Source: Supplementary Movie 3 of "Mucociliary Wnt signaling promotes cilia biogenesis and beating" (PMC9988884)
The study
The authors use the ciliated skin of Xenopus tropicalis embryos to test whether Wnt signalling has a role in motile cilia. They reduce individual pathway components with antisense morpholinos and examine the cilia of multiciliated cells in the epidermis.

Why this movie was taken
It belongs to a set of high-speed recordings of multiciliated cells in embryos injected with control, ccny/ccnyl1, lrp6 or β-catenin morpholino. This one is the lrp6 morpholino (label "lrp6 Mo"); Lrp6 is a Wnt co-receptor. Single greyscale panel with no fluorescent marker. The methods for high-speed imaging, written for another experiment and probably the same here, give a live embryo (about stage 28) held between coverslips, differential interference contrast, 20x water objective and 0.43 µm pixels. Recorded at 993 frames per second; one second (993 frames) is shown, slowed to 60 frames per second. About half of the frames in the file are distinct. No clock or scale bar is printed.

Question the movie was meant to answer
What do the cilia of multiciliated cells look like, and how do they move, if at all, in an embryo given lrp6 morpholino?

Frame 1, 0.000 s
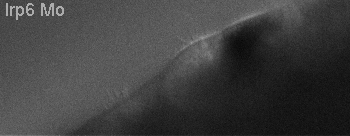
The skin of a Xenopus embryo is a mucociliary epithelium, in which multiciliated cells sit scattered among mucus-secreting and ion-transporting cells. In normal embryos each multiciliated cell carries roughly a hundred or more motile cilia, rooted in basal bodies at its apical surface. Axonemal dyneins slide the microtubule doublets to bend each cilium, and the coordinated strokes, typically some tens per second, drive fluid along the body. At 993 frames per second, one such stroke would be spread over dozens of frames.

Here the embryo has received lrp6 morpholino, which should lower a co-receptor that relays Wnt signals from the membrane. The test is whether its loss affects how cilia form, how they move, or both.

The epidermis is seen edge-on against the medium, with the opaque tissue of the embryo behind it. Fine, hair-like cilia project from two places: a small row with gaps between its members, and a few faint ones on a neighbouring bulge of the surface, probably another multiciliated cell. Cilia have therefore formed, but these tufts look sparse and short, although thin cilia outside the focal plane could be missed. One frame cannot show whether they beat, and without the control I cannot assign the sparseness to Lrp6 loss.

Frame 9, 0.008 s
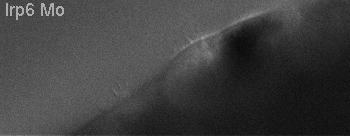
The cilia that remain in this lrp6-morpholino embryo are motile. Within 8 ms the tuft on the lower cell goes from a comb of nearly straight cilia, to a few leaning ones, to a curved, hook-like pair, while the skin beneath them stays still. On the neighbouring bulge, a cilium slanted away from the surface gives way to a more upright one, then to a short, slanted one, though I cannot be sure these are the same cilium.

A change in curvature this fast, over a stationary cell, is best explained by dyneins sliding doublets in the axoneme. Drift of the embryo would have moved the surface too, but cilia being pushed by their neighbours' flow cannot be fully excluded.

The interval is too short to show a complete stroke, so beat frequency and coordination remain open. Because cilia swing in and out of focus, the sparse count in the first frame may be partly an underestimate.

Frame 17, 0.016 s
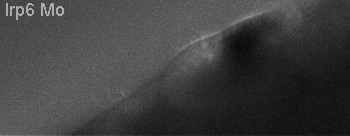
The cilia on the lower cell keep changing shape, which fits active beating. The hooked pair gives way within about 3 ms to two separate cilia, one leaning low near the skin and the other standing more upright closer to the bulge. By the end of the interval only a short, kinked cilium stays clear, close to the surface, with at most a faint trace beside it. Ciliary beats typically have a recovery phase in which the cilium bends and travels near the cell, and this low, kinked shape could be that phase. A cilium tilting out of focus would look similar.

On the bulge, the short slanted cilium fades from view while the skin stays put, so it has probably swung flat or out of focus rather than been lost.

The lower tuft has not clearly returned to its opening comb-like pose after 16 ms, but with individual cilia untraceable this does not give a beat period. The differing poses could reflect metachronal phase lags or poor coordination.

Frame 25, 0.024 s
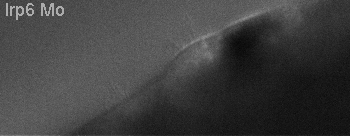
The lower cell's cilia straighten again, which supports reading the low, kinked shape as one phase of a beat rather than a fixed deformity. Within about 3 ms the short, kinked profile is replaced by a longer, nearly straight cilium standing off the skin, with a shorter one beside it. This could be a cilium unfolding from recovery into its effective stroke, although I cannot prove it is the same one. By the end only faint, leaning traces remain, probably because the cilia have tilted out of focus.

On the bulge, a long, slanted cilium comes into view above skin that stays still, so the earlier disappearance was not ciliary loss. It also weakens my first impression that the tufts are short: bending and tilt hide much of their length. The two cells show their clearest extended cilia a few milliseconds apart, but without a full cycle for either, this says nothing firm about coordination.

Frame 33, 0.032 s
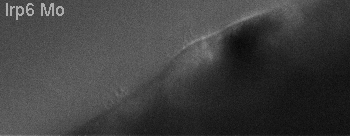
The cilia on both cells fold down toward the skin, as expected when a beat passes from an extended posture into a bent one. On the lower cell, the faint leaning traces give way within about 3 ms to one sharp, straight cilium. About 4 ms later, short hooked cilia lie close to the surface in its place. On the bulge, the long, slanted cilium is replaced by a shorter, fainter one and then by several short projections near the skin. The skin stays still, so dynein-driven bending remains the best explanation, with tilt out of focus adding to the apparent shortening.

The hooked posture on the lower cell was last seen at about 8 ms, so a beat of some tens per second, within the usual range, is plausible. The 24 ms gap is not yet a period: straight cilia appeared twice only about 8 ms apart, so different cilia are probably at different phases and the two hooks need not be the same cilium. Lrp6 depletion has evidently not abolished motility here, but stroke quality needs the control.

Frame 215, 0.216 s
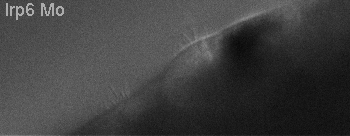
Both multiciliated cells keep up their ciliary motion about 0.18 s later, so the earlier movement was not a brief twitch. Over the last 33 ms, the lower cell's cilia pass from hooked and short shapes through an upright pair and a low, short posture, then end as several fine, nearly straight cilia. On the bulge, the cilia almost vanish against the skin, reappear upright, flatten again, and end as two or three long, slanted ones. Repeated folding and re-extension over still skin fits dynein-driven beating, with ATP supply and axonemes good enough to sustain it.

Enough cycles have now passed to give a rate: the lower cell's cilia swing back and forth about 30 times per second. The bulge gives a broader mixture around 25 to 30 per second, as expected if its cilia are less regular or drift through focus.

Both cells end with extended cilia, but this moment cannot show that they are coordinated. The tufts still look sparse, though more cilia are clear now than in the previous frame. Whether Lrp6 loss reduces number or stroke quality still needs the control.

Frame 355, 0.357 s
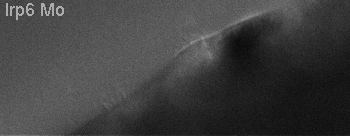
Both multiciliated cells are still beating about 0.14 s later, with no visible decline, so the axonemes are sustaining motility with Lrp6 depleted. The bulge now looks almost bare and the lower cell shows a gapped row of short, leaning cilia, but these are passing phases: long cilia stood on the bulge only about 20 ms earlier.

In the last 32 ms, the lower cell's cilia go from long and leaning to short and hooked within about 4 ms, then stand nearly straight again about 8 ms later. While they are hooked, the bulge still has long, slanted cilia, which fold low only afterwards. The two cells are therefore not in step here, which weakens any hint of synchrony from their both being extended at 0.216 s. A phase lag between cells need not be a defect, since metachronal beating also produces lags.

The tufts still look sparse at every phase, which makes a real shortage of cilia more plausible, though focus and the missing control still limit that reading.

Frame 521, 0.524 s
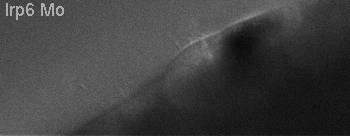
Both multiciliated cells are still beating about 0.17 s later with no visible decline, and a particle suspended beyond the lower cell's cilia now reports the flow near them. It has been clear since about 0.41 s and advances steadily along the skin toward the bulge, about 3.5 µm in 0.11 s, or roughly 30 µm/s. A wobble of under half a micrometre, as expected near beating cilia whose recovery strokes partly undo each push, is superimposed. It is therefore being carried one way rather than held in place, but slowly: cilia-driven flow over control Xenopus laevis skin is nearer 600 µm/s (PMC12155070). One particle, at an unknown depth, is not proof that Lrp6 depletion impairs clearance.

The lower cell's cilia stand long and nearly straight, become hooked about 4 ms later, then fold low. The bulge keeps long, slanted cilia during the hooked phase and folds only afterwards. The same order appeared near 0.357 s, so the lag may be consistent, which favours some metachronal coordination over random timing, though two examples are few. The tufts remain sparse at full extension.

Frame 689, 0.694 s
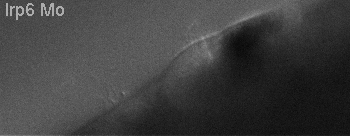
Both multiciliated cells are still beating about 0.17 s on, over skin that stays in place, so dynein-driven motility has now lasted most of the second without visible decline despite the lrp6 morpholino. In the last 33 ms, the lower cell's cilia go from a gapped comb of about four nearly straight shafts to short hooks, fold low, then begin to re-emerge as curved shafts.

The bulge now shows only faint cilia during the hooked phase, and its long, upright cilia are clear about 8 ms later, when the lower cell's are already low. My suggestion of a consistent lag therefore looks too strong: the cells may beat at slightly different frequencies or be only loosely coupled.

The particle beyond the lower cell kept moving toward the bulge until about 0.63 s, some 7 µm in all, then faded, probably by leaving the focal plane. It was thus not tethered, and the flow that carried it was one-way but slow. Faint specks also hang above the bulge, just beyond the reach of its cilia; they may be mucus or debris gathering there, although cilia tips could contribute. The tufts stay gapped even when extended; linking this to Lrp6 still needs the control.

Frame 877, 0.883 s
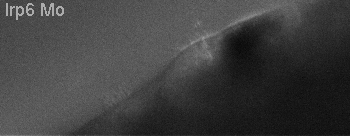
Both multiciliated cells are still beating, so motility has lasted nearly the whole second without visible decline despite the lrp6 morpholino. The latest stroke shows its timing well. The lower cell's row of slanted cilia shortens and hooks within 8 ms, narrows to one short, bent cilium at its bulge-facing end, then spreads out again into a similar row after about 32 ms. That is roughly 30 beats per second, in line with the rate since the start.

The row re-forms from the bulge-facing end, which probably reflects phase differences among neighbouring cilia, though sequential tilt out of focus would look similar.

The bulge's slanted cilia fold low soon after those of the lower cell and recover less clearly. Small bright specks above it barely move through the stroke, so they are more likely trapped material than swinging tips.

At full extension the lower row now shows perhaps six cilia, more than the four noted earlier, so focus does hide some. The tuft is still small and open beside the control-morpholino recording, where each tuft is a dense, overlapping canopy stretching nearly twice as far along the skin, so a real shortage in these two cells remains likely.

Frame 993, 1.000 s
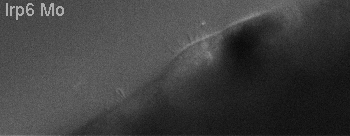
Both multiciliated cells are still beating as the second ends, so lrp6 morpholino has not stopped ciliary motility in these two cells. On the lower cell, a comb of slanted cilia becomes a few hooks within about 4 ms, spreads into a low row, then re-forms as a comb and hooks again about 24 ms after the first hooks. That cycle is shorter than most: over the last 0.15 s the cell averages about 33 beats per second, so single strokes vary around a rate that has stayed near 30.

The fold looks quick and the return slower, but this is not secure evidence of an effective stroke. Sweeps across the two tufts run in both directions, nearly evenly on the bulge, whereas in the control-morpholino recording they run strongly one way, as expected for a metachronal wave. The bulge shows upright cilia around both hooked phases, so the two cells probably beat at similar rates with an offset in this interval.

The specks above the bulge sharpen into one particle that shifts only slightly, perhaps held in mucus. The sparse tufts and weak one-way sweep point to poorer fluid propulsion than in the control, but one recording of each cannot assign this to Lrp6 loss.

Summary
Multiciliated skin cells move fluid when axonemal dyneins slide microtubule doublets, bending each cilium in an asymmetric, repeating stroke. In this lrp6-morpholino embryo, two sites along the epidermis, probably two multiciliated cells, beat from 0.000 to 1.000 s without visible decline. Posture changed within 8 ms while the skin stayed still. The lower cell's cilia cycled between straight, slanted combs (0.216 s), short hooks (0.694 and 1.000 s) and low, folded shapes, at about 30 beats per second throughout (range 28 to 36). The bulge's cilia rose and folded at a similar but less regular rate. The two cells were often out of phase, and their offset was not fixed. A particle beyond the lower cell drifted along the skin toward the bulge at roughly 30 µm/s from about 0.41 to 0.63 s. Faint specks hung above the bulge from about 0.56 s and sharpened after 0.8 s into a particle that jittered with little net travel. The tufts looked gapped at full extension, although focus hides some cilia.

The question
The movie answers this in large part. Cilia form and move after lrp6 morpholino: the lower cell goes from a faint comb at 0.000 s to leaning traces at 0.024 s, straight shafts at 0.216 s and hooks at 0.694 and 1.000 s. The cilia are thin and flexible and appear sparse, with at most about six resolved in the lower row. Their motion is repeated bending rather than drift or isolated twitching. In the matching control-morpholino recording, each tuft is a dense, overlapping canopy whose moving area is nearly twice as long along the skin (about 33 µm against 17 to 21 µm). The control cilia beat about 17 times per second, in sweeps that mostly run one way. The morphant tufts are therefore smaller, sparser, faster and less directional than these control tufts. One recording of each cannot prove that Lrp6 loss is the cause, and viewing angle and focus differ; more embryos and evidence of how far Lrp6 was depleted are needed.

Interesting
First, transport is slow although the cilia beat fast. The particle near the lower cell covers about 30 µm/s, whereas a particle passing over the control tufts covers roughly 500 to 1,100 µm/s; control Xenopus laevis skin averages about 590 µm/s (PMC12155070). I am confident of the speeds along the image, less so that ciliation explains the difference, since each is one particle at unknown depth and distance from the cilia. Tracking many beads at a fixed height in control and morphant embryos would test it.

Second, a faster beat with a weak one-way sweep could mean that sparse cilia meet less load and lose the flow coupling that normally aligns their phases, or that basal bodies are poorly oriented. This is a guess. Raising the viscosity of the medium, and labelling rootlets to read basal body orientation, would separate the two.

Third, the lag between the two cells changes: hooks on the lower cell coincide with long cilia on the bulge near 0.357 and 0.524 s, but not just before 0.694 s. Slightly different rates or weak coupling would both do this. I am moderately sure of the change; records of many cycles from neighbouring cells would test it.

